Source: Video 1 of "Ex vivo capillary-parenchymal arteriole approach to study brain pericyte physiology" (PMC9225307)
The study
The authors dissect parenchymal arterioles with attached capillaries out of mouse cortex, free of surrounding neural tissue, seal and pressurize them (40 mmHg), and test how smooth muscle cells and pericytes on them behave.

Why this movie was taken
To test whether the preparation can capture calcium signals in individual contractile pericytes, the type typically found on first- to fourth-order capillaries. The vessel is from an SMMHC-GCaMP6f mouse, so mural cells carry a green calcium sensor (brighter when calcium rises). A pipette about 15 µm away puffs 100 nM U46619, a thromboxane A2 receptor agonist, at one pericyte (20 s, 5 psi); another pericyte is not targeted. TRITC-dextran (red) in the puff marks the drug; red gain was lowered, so red may under-report its arrival. The puff's start time in the movie is not stated. Confocal, single merged panel; printed clock 0 to 59.94 s, 112 frames, about 0.54 s apart. Scale bar 10 µm.

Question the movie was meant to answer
Does green fluorescence in the pericytes change over the recording, and if so where and when relative to the red signal?

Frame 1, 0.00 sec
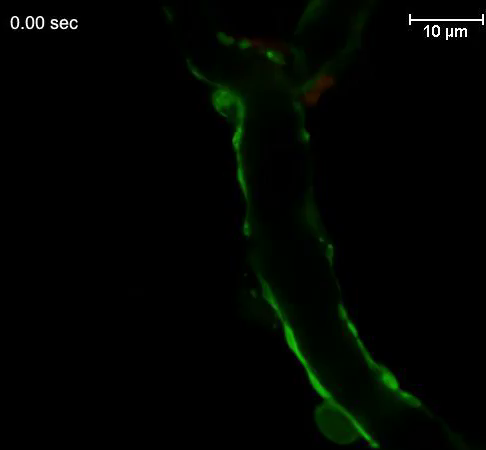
Contractile pericytes wrap this cortical capillary, which has been freed from neurons and astrocytes and pressurized, so any response must arise in the vessel wall itself. The tube is open, roughly 8-9 µm across, and branches at one end. In the optical section, GCaMP6f outlines the mural cells as thin, beaded processes along both walls. Rounded bulges, probably pericyte cell bodies, sit at the branch point and farther down on each wall. The endothelium and lumen stay dark because the sensor is restricted to mural cells.

In contractile mural cells generally, U46619 activates Gq-coupled thromboxane receptors. IP3 then releases stored calcium and calcium channels add entry from outside, and calmodulin and myosin light-chain kinase drive contraction. The puff asks whether one pericyte can be driven this way while another, untargeted, serves as a local comparison.

The sensor already glows before any change can be judged. This fits resting calcium, perhaps raised by pressure, but brightness also depends on sensor amount and focus, so the large, dim body on the lower wall is not necessarily low in calcium. TRITC-channel signal appears only as compact patches at the branch, not as a spreading cloud. It could be trapped dextran or autofluorescent material, and it does not establish that the drug has arrived.

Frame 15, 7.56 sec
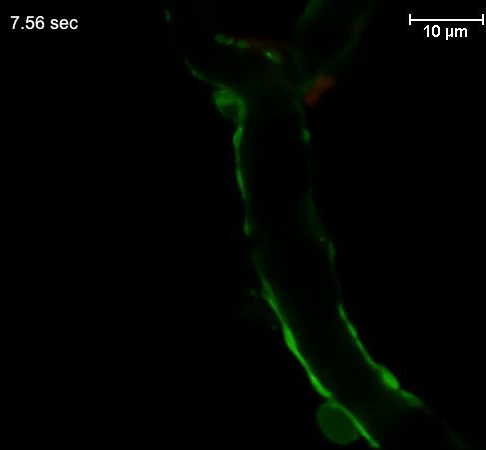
The mural cells hold a resting calcium level through these first 7.6 s, with no sign that U46619 has reached them. In the pericyte far from the branch, GCaMP6f stays within a few percent of its starting level in the processes on both walls and in the large body, and no flash or travelling wave crosses it. The capillary also keeps its width, so the wall shows no contraction.

The pericyte at the branch changes most: its body and its process lose roughly a fifth to a quarter of their signal in the first 1.6 s and are then steady. The body keeps the same outline and the same internal pattern, a brighter side and a dimmer patch enclosed by a rim. A brief settling of focus or quick early bleaching probably explains this; a small fall in resting calcium at that end cannot be excluded. The dim patch may be the nucleus, if it holds less sensor than the cytoplasm.

The TRITC-channel patches stay fixed and do not spread, which favours trapped or autofluorescent material over fresh puff. With red gain lowered, an early, dilute arrival cannot be excluded. The interval therefore serves as a provisional baseline.

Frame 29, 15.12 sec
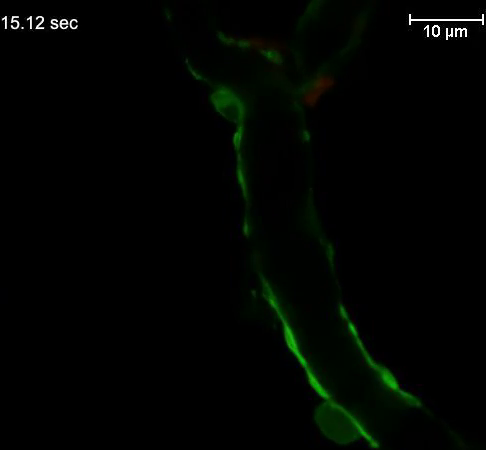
The mural cells are still at rest at 15 s, and no pericyte shows a sustained calcium rise. GCaMP6f in the far pericyte stays within about 3% of its resting level. The one exception is a single-frame rise of some 15% near 14 s in a swelling on the large-body wall. It did not spread or last, so it is at most a small local calcium event and does not count as a response. The capillary keeps its width, so there is no contraction either.

The pericyte at the branch is also quiet: its body stays where it was, with the same brighter side and the same rim around a dimmer patch. That persistence fits a fixed structure such as the nucleus rather than calcium moving through the cell.

TRITC-dextran has not reached the wall, since the signal stays in the same patches. The quiet cells therefore probably reflect a longer baseline, not a failure to respond to U46619, although weak, undetected drug arrival remains possible.

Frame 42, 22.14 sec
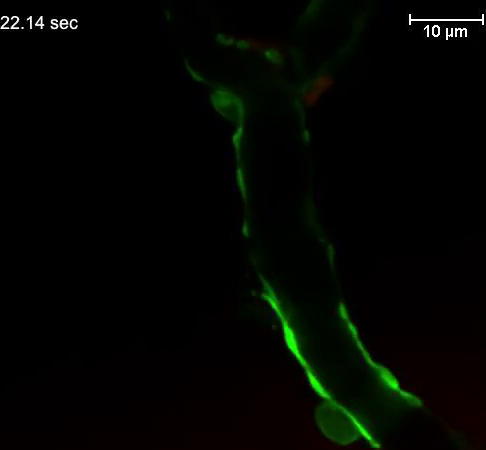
The pericyte far from the branch has begun a calcium rise, probably its response to U46619. Small GCaMP6f rises of 15-25% appear first, at 18.4-19.4 s, in the branch-side end of the process on the wall opposite the large body and, slightly later, in the branch-side end of the process on the body's own wall. At 20.0 s the branch-side swelling on the body's wall doubles in a single frame, and within another frame both walls are raised by about 30-75%. A local trigger that recruits the rest of the cell would look like this, through store release or calcium entry, but so would drug reaching different parts at slightly different times. The large body itself flashes by about a third at 21.6 s and partly subsides. The opposite wall may be the same cell wrapping the tube.

A faint TRITC-dextran haze appears around this end at about 18.9-19.4 s and strengthens steadily. Drug arrival and calcium rise therefore nearly coincide, but low red gain prevents ordering them. The branch pericyte, outside the visible haze, stays at baseline, which argues against a general brightness change. The capillary has not narrowed, so any contraction lags behind.

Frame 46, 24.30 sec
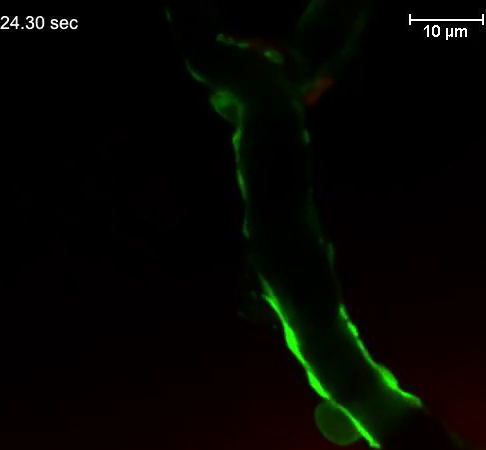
The far pericyte's calcium response is being sustained and is still climbing along the opposite wall. GCaMP6f stays at about 1.3-1.9 times rest in the process beside the large body, while the opposite wall dips slightly at 23.2 s and then climbs, so that by 24.3 s both walls stand near 1.7-2.1 times rest, including the tail beyond the bulge. A faint glow between the walls strengthens the idea that one cell wraps the tube, though two neighbouring cells remain possible.

TRITC-dextran has deepened and is about half again as strong outside the opposite wall as outside the large-body wall. That wall was among the first to show a small rise, yet the largest single jump came on the other side. Drug concentration alone therefore does not set the pattern; local differences in receptors, stores or sensor could contribute. Continued receptor drive, with ongoing release or calcium entry, would probably hold the signal up.

The large body is back near its resting level, so its brief flash did not become a plateau. The branch pericyte shows no rise, so the response remains local, and the capillary has not narrowed.

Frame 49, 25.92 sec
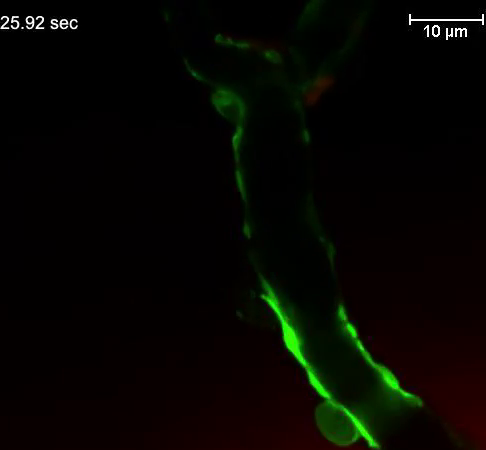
The far pericyte's calcium response now reaches its cell body, which fires a clear transient on top of a high level in the processes. The large body's GCaMP6f signal doubles within one frame at 24.8 s, rim and interior together, and has eased to about 1.5 times rest by 25.9 s. The body's outline barely moves as it does so, which makes a calcium rise a better explanation than a focal change. The interior rises as much as the rim, so either the nucleus holds some sensor and follows the cytoplasm, or much of the signal comes from cytoplasm above and below it.

The processes on both walls stand at about 1.8-2.5 times rest, with frame-to-frame dips. TRITC-dextran still bathes this end, so continued receptor activation probably keeps store release or calcium entry going against the pumps that clear calcium. The glow between the walls strengthens too, as expected if processes wrap the tube above or below the section.

The bright processes end abruptly toward the branch and the branch pericyte stays at baseline, so the signal has not spread to it. The gap between the responding walls is not yet clearly smaller.

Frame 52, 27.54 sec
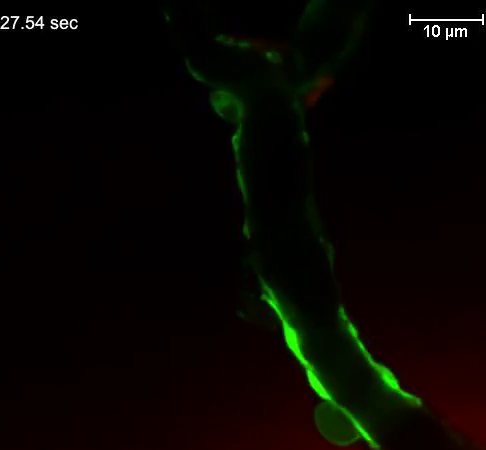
The far pericyte keeps its processes at a high calcium level while the transient in its large cell body ends. GCaMP6f in the body falls from about 1.5 times rest to 1.15-1.2 by 27.0 s, some 2 s after it peaked. Meanwhile the process running past it stays near twice rest and the opposite wall near 1.6-1.9. The body therefore seems to handle calcium on its own timetable: a brief rise that is pumped or buffered away, next to processes in which supply still matches removal. A single optical section cannot show how freely the two exchange calcium.

On the opposite wall, the end of the process nearest the branch is slightly dimmer while the bulge stays bright. The glow between the walls eases a little without disappearing.

TRITC-dextran still surrounds this end and is stronger by 27.5 s, so receptor drive probably continues. The branch pericyte shows no rise, so the response remains local. The gap between the branch-side ends of the responding processes is about 7.5 µm, against 7.8 µm at rest. That is too small a change to call contraction.

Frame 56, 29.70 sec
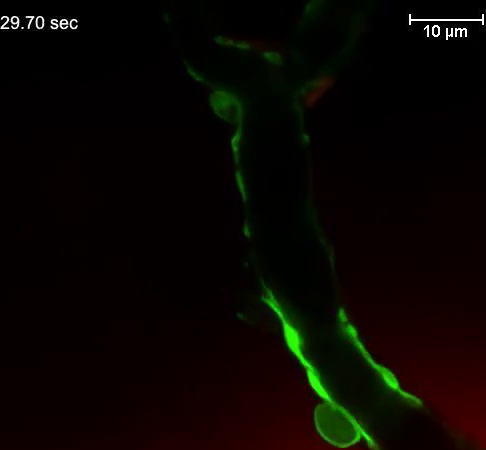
The far pericyte fires again, at two sites, on top of its calcium plateau. On the wall opposite the large body, GCaMP6f in the branch-side end of the process flares to about 3.4 times rest at 28.1 s and is back near 1.9 a second later. The large body then doubles its signal a second time, at 29.2 s, and holds it at 29.7 s, while the adjoining process hardly changes. The process flare and the body's transient are about a second apart and do not spread to each other visibly, so they look like separate local releases or entry events. The body's rim is now brighter than its interior, partly real cytoplasm around the nucleus and perhaps partly a slightly different section.

TRITC-dextran still bathes this end and keeps strengthening, so receptor drive probably continues. The branch pericyte shows no comparable rise.

The branch-side ends of the responding processes are drawing together: their gap is about 7.4 µm, some 5% below rest, while the capillary nearer the branch keeps its width. This is the first hint of local contraction, about 8-10 s after calcium rose. A slow shift of the section could still mimic it.

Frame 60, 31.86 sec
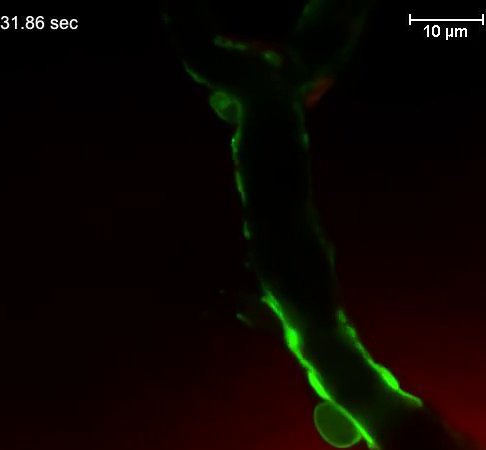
The far pericyte remains in its calcium plateau, with brief local events riding on it. On the wall opposite the large body, GCaMP6f in the branch-side end of the process flares to about 3.2 times rest at 30.2 s, then fades stepwise to about 1.5 by 31.9 s. The bulge and tail beyond it stay raised. This is the second flare there, 2.2 s after the first at 28.1 s, which suits repeated release and refilling of a local store. The process moves only a few hundredths of a micrometre from frame to frame, so sideways motion does not explain it, although a change of depth could contribute. In brain slices, U46619 likewise raises calcium-signal frequency in ensheathing pericytes, in bodies and processes (PMC8294852).

The large body's second transient lasts about 2 s and is easing by 31.9 s. The original process keeps roughly twice its resting signal.

TRITC-dextran still bathes this end, and the branch pericyte shows no rise. The gap between the branch-side ends of the responding processes continues to shrink, to about 7.1 µm, or 9% below rest, while the capillary nearer the branch does not narrow. Local contraction is becoming likely.

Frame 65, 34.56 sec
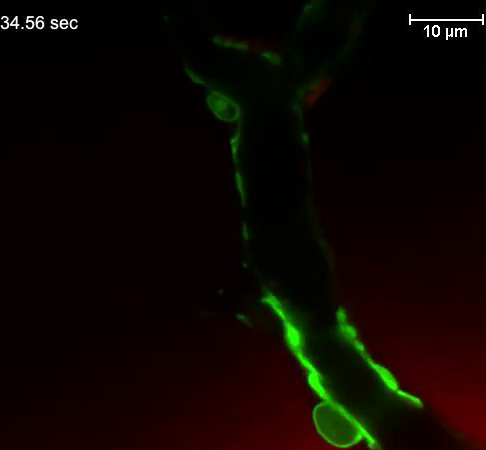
The far pericyte sustains its calcium plateau and keeps firing local events, while the capillary beneath it narrows. On the wall opposite the large body, GCaMP6f in the branch-side end of the process flares a third time, to about 2.9 times rest at 32.4 s. With the flares at 28.1 and 30.2 s that makes an interval of about 2.2 s, suggesting a local release-and-refill cycle. After this flare the site stays near 2.2-2.4 instead of falling back. The large body's signal doubles a third time, at 32.9 s, and holds through 34.6 s; rim and interior both rise, which strengthens the case that the body takes part.

TRITC-dextran still bathes this end, so U46619 probably keeps driving the receptors. The branch pericyte shows a fuller rim around its dim interior and has shifted slightly, without a comparable rise.

The gap between the branch-side halves of the responding processes is now about 7.0 µm, some 10% below rest, whereas the body-side half and the capillary nearer the branch are unchanged. Both walls move inward. Contraction by the calcium-loaded processes, roughly 14 s into the response, fits this well, though a slowly shifting section remains possible.

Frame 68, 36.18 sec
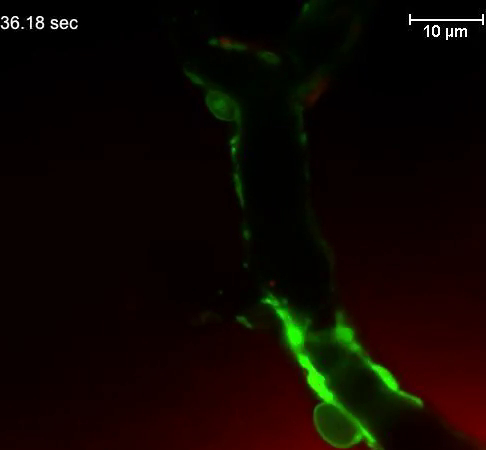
The far pericyte keeps its calcium plateau as the capillary beneath it narrows further, and its processes can now be seen encircling the tube. A GCaMP6f-bright strand links the two walls near the branch-side end, faint at 35.1-35.6 s and distinct by 36.2 s, with a weaker strand below it. This is the best support yet for one cell wrapping the tube, although interlocking neighbours could look similar. The strands probably came into the section rather than switching on, because the branch pericyte, still without a calcium rise, also shifts by over half a micrometre.

The gap between the branch-side ends of the processes is down to about 6.7 µm, 14% below rest. Most of this built up over the previous 8 s, before the strand appeared, and the capillary nearer the branch is only 1-2% narrower, so local contraction is a good explanation. The newest part of the narrowing is less certain, since a cut nearer the tube's roof or floor would add to it. In rat cortical slices, U46619 narrows capillaries at pericyte bodies by about 20% (PMC9057602).

The swelling next to the large body flares to about three times rest at 36.2 s, while the body's own signal eases to 1.7. TRITC-dextran persists, so receptor drive probably continues.

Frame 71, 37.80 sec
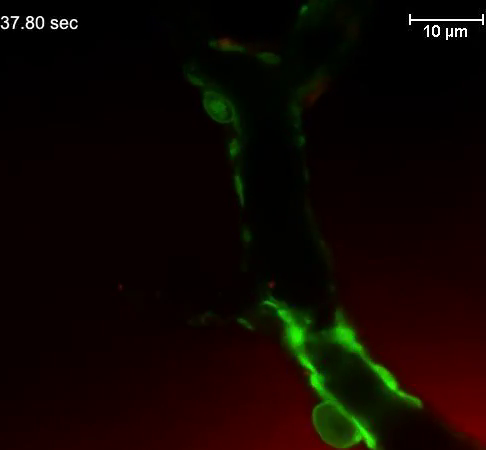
The far pericyte keeps its calcium plateau, and the walls beneath it come closest together. The gap between the branch-side ends of its processes falls to about 6.1 µm at 37.3 s, some 21% below rest. Contraction probably contributes, since the gap had been shrinking for about 10 s. The last step is mixed with movement: the whole capillary shifts by nearly a micrometre, cross-strands and outside debris come into the section, and the body-side half and the capillary nearer the branch also read about 3-4% narrower. A section nearer the tube's roof or floor therefore exaggerates the minimum.

The calcium signal is uneven along the cell. GCaMP6f in the swelling next to the large body drops from its flare at 36.2 s to 1.8 times rest by 37.8 s. The opposite wall's branch-side node climbs to nearly three times rest, and the opposite bulge and tail hold. The large body flashes once more at 37.3 s.

The branch pericyte shows a brighter core within its rim, without a rise in its processes. That core weakens a simple reading of its interior as a sensor-poor nucleus. TRITC-dextran at the far end is about at its strongest.

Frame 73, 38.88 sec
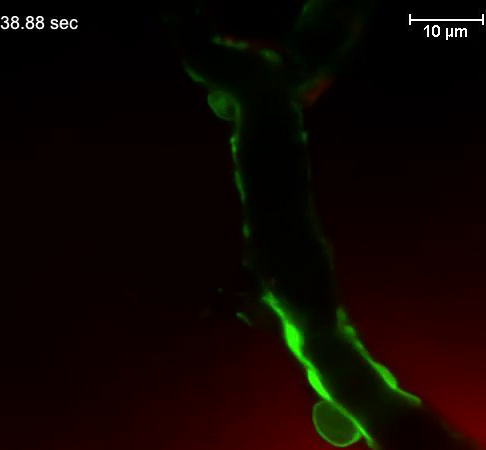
The far pericyte's narrowed segment partly reopens within about a second, and calcium on the wall opposite the large body begins to fall. The gap between the branch-side ends of the processes goes from 6.2 µm at 37.8 s to 7.2 µm at 38.9 s, still about 7% below rest. At the same time the strand joining the walls disappears, the branch pericyte's body returns toward its earlier place and the capillary nearer the branch regains its width. The fast part is therefore probably the vessel moving back through the section, perhaps because the push of the puff has stopped; the 7% that remains is the more credible contraction.

The TRITC-dextran haze stops rising in this interval, about 19-20 s after it appeared, which fits the end of a 20 s puff.

On the opposite wall, GCaMP6f at the branch-side node falls from nearly three times rest to about 1.5, and the tail falls to 1.2. The large-body wall dips at 38.3 s and is back above twice rest in its swellings by 38.9 s, so the two sides are not clearing calcium in step. The large body stays at about 1.7. The branch pericyte shows no rise.

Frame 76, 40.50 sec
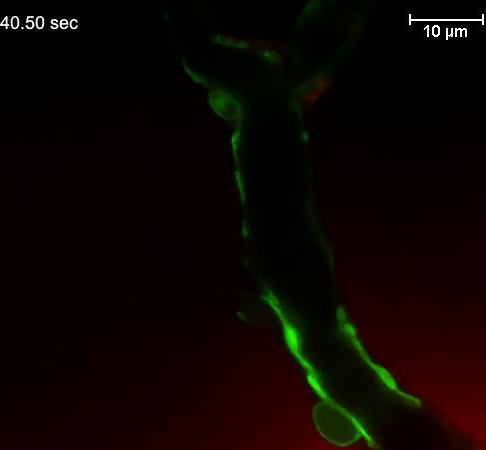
The far pericyte has passed its peak, and its calcium is now falling unevenly along the cell. By 40.5 s the tail on the wall opposite the large body is back at its resting level and the bulge is only about 20% above it. The large body has dropped from 1.7 to 1.2 times rest. The branch-side swelling on the large-body wall eases from about 2.4 to 1.7, and the one next to the body from 2.2 to 1.5. The opposite node flares once more, above twice rest at 39.4-40.0 s, and is down to 1.7 by 40.5 s. The pumps that clear calcium therefore seem to be winning first in the opposite tail and the body, while local release or entry persists nearer the branch.

TRITC-dextran still bathes this end but is weaker. With a 20 s puff beginning just before the haze appeared, the supply should now have stopped, so the falling calcium probably reflects U46619 beginning to wash away. Slow unbinding could account for the sites that stay high.

The branch pericyte shows no rise. The gap between the responding processes holds at about 7.3 µm, some 7% below rest, so a small contraction may persist.

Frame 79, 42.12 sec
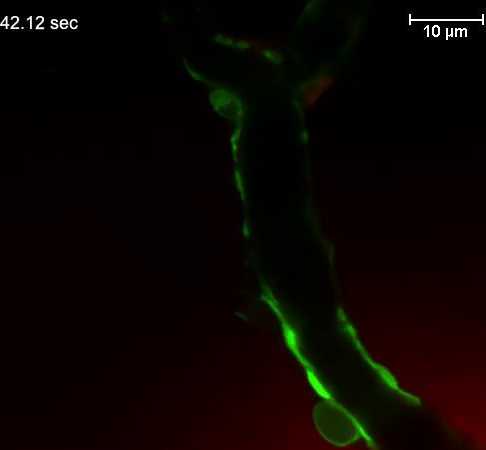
The far pericyte's calcium continues to fall as U46619 around it begins to clear. GCaMP6f on the wall opposite the large body is down to about 1.2-1.3 times rest by 42.1 s, with its tail near rest, and the branch-side swelling on the large-body wall has eased to 1.5. The TRITC-dextran haze is at about three-quarters of its peak. Calcium is therefore falling while some drug is still present, as expected if receptor drive is weakening or desensitizing while pumps and exchangers restore the resting level.

The decline is not smooth. The swelling next to the large body reaches 1.9 times rest at 41.0 s, 1.3 at 41.6 s and 1.9 again at 42.1 s. The opposite node and the large body have their small peaks at 41.6 s. Because sites flicker separately while the capillary hardly moves, residual local calcium events are a reasonable explanation, though small changes of depth may add to them.

The branch pericyte's interior changes pattern without a rise in its processes. The gap between the responding processes widens to about 7.5 µm, closer to its 7.8 µm at rest, so the small contraction appears to be relaxing along with calcium.

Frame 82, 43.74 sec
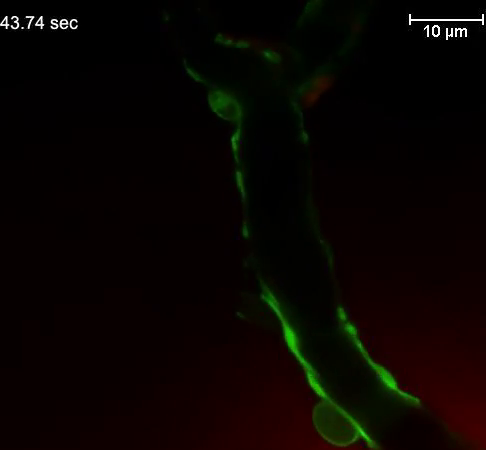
The far pericyte's calcium is now well down from its peak. By 43.7 s GCaMP6f in both swellings on the large-body wall is about 15-25% above rest, where it was more than doubled some 6 s earlier. The opposite wall is 10-20% above rest except at its branch-side node, still about 40% above. The large body is within about 10% of its starting level. The TRITC-dextran haze is still near two-thirds of its peak, so calcium is falling faster than the visible dye. Desensitizing receptors, emptied stores or an effective-drug threshold could each explain that; dextran also need not clear at the same rate as U46619.

The swelling next to the large body keeps a raised signal to 42.7 s and then drops abruptly to 1.2 at 43.2 s and stays there. Several earlier dips at this site refilled, so one drop alone could be a pause between local events, but here the rest of the cell is falling as well.

The branch pericyte shows no rise. The gap between the responding processes is about 7.6 µm, nearly back to rest.

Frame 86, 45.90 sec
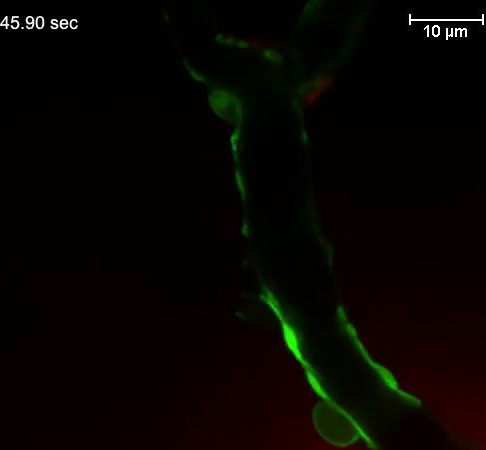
The far pericyte, its calcium largely lowered, still fires brief local events. GCaMP6f in both swellings on the large-body wall jumps at 44.3 s, to about 2.1 and 1.8 times rest, and falls back within a frame or two. The branch-side part of the opposite wall then rises to about 1.7 at 44.8 s, and the branch-side swelling on the large-body wall again reaches 1.85 at 45.9 s. Between events most of the cell sits only 5-30% above rest, and the large body and opposite tail are near their starting level. The sustained component has mostly gone, then, but U46619 remaining nearby can probably still trigger repeated release or entry.

The events on the two walls show no consistent alternation, which argues against the vessel simply rocking through the optical section. Their timing at separate sites fits local calcium release better, although depth changes cannot be ruled out in one plane.

The TRITC-dextran haze is at about half its peak. The branch pericyte's body changes pattern without a rise, and the walls of the responding segment have nearly regained their resting spacing.

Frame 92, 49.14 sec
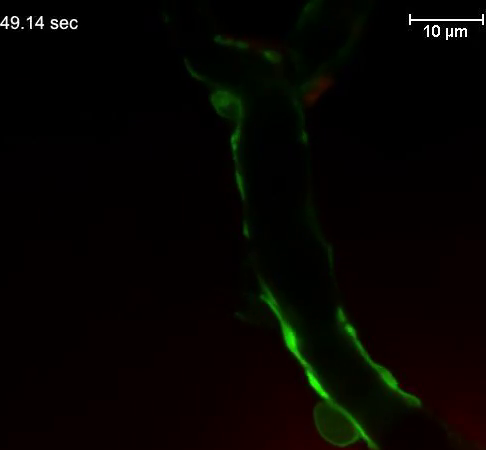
The far pericyte's sustained calcium signal has nearly gone, leaving scattered local events as U46619 washes out. By 46.4-47.5 s GCaMP6f is within about 20% of rest at most sites. The opposite bulge and tail, which had been nearly doubled in the plateau, are back to rest by 48-49 s, and the large body is within about 5% of it. This is real clearance, because it holds across many frames and at several sites on both walls.

The exception is the large-body wall. Its tail flashes at 47.5 s, and its branch-side swelling, where the first large jump occurred, doubles again at 48.1-48.6 s, with smaller rises in the neighbouring swelling and in the opposite node. That site may hold a more excitable store or more receptors, so that fading drug can still trigger it. It eases to about 1.5 by 49.1 s.

The TRITC-dextran haze is down to about a third of its peak. The branch pericyte shows no rise. The gap between the responding processes is about 7.4-7.6 µm, a little under rest, so relaxation is nearly but not quite complete.

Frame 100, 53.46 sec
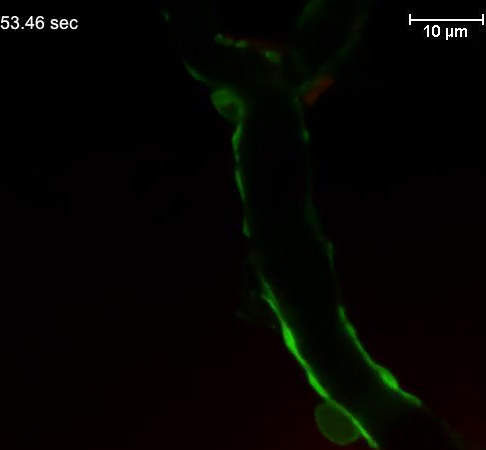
The far pericyte is close to its resting calcium level, with only small local events left. From 49.7 to 53.5 s GCaMP6f in the opposite wall stays within about 20% of rest, and its bulge and the large body within about 10%. The large-body wall shows short rises, to 1.4 in its tail and branch-side swelling at 50.8 s and 1.5 in its tail at 52.9 s, each gone within a frame or two. Extrusion and re-storage of calcium have therefore nearly cancelled the response about 12-15 s after the haze stopped rising.

The TRITC-dextran haze is down to about a fifth of its peak. Calcium and visible drug now decline together toward baseline, as expected if receptor activation had been maintaining the signal, although receptor desensitization would give a similar fall.

The branch pericyte shows no rise and is slightly dimmer than at the start, probably from bleaching or a small shift. The gap between the responding processes is back to about 7.8 µm by 53.5 s, its resting value, so the narrowing seen during the calcium plateau has reversed.

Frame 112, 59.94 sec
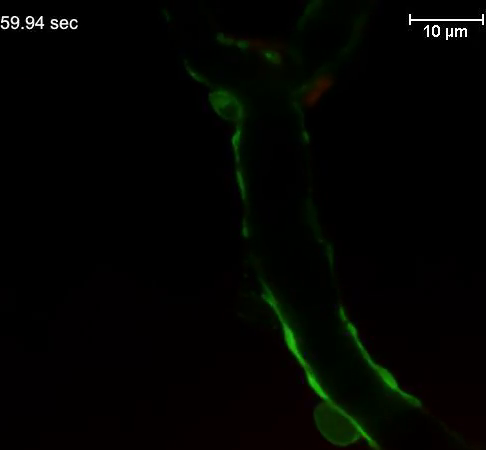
The far pericyte ends the recording with its calcium essentially back at rest. After a last group of local events on the large-body wall, about 1.5 times rest at 55.6-56.7 s and again at 57.8 s, GCaMP6f is within about 10% of its starting level at every site from 58.9 s. The branch pericyte has dimmed by some 10-14%, probably from bleaching or focus, so a small residual elevation in the far cell could be hidden. A reversible rise like this fits receptor drive that ends as U46619 washes out; the TRITC-dextran haze is at about a tenth of its peak.

Over the recording, calcium rose only in the pericyte at the end the haze reached first and most strongly, nearly as the haze appeared, and did not visibly spread. A much weaker haze later reached the branch pericyte without producing a rise. Its silence probably reflects low drug exposure and poor coupling between the cells, not inability to respond.

The gap between the responding processes is 7.7-7.8 µm, its resting value. The narrowing during the plateau and its reversal afterwards are therefore consistent with a small local contraction, which movement through the section prevents me from proving.

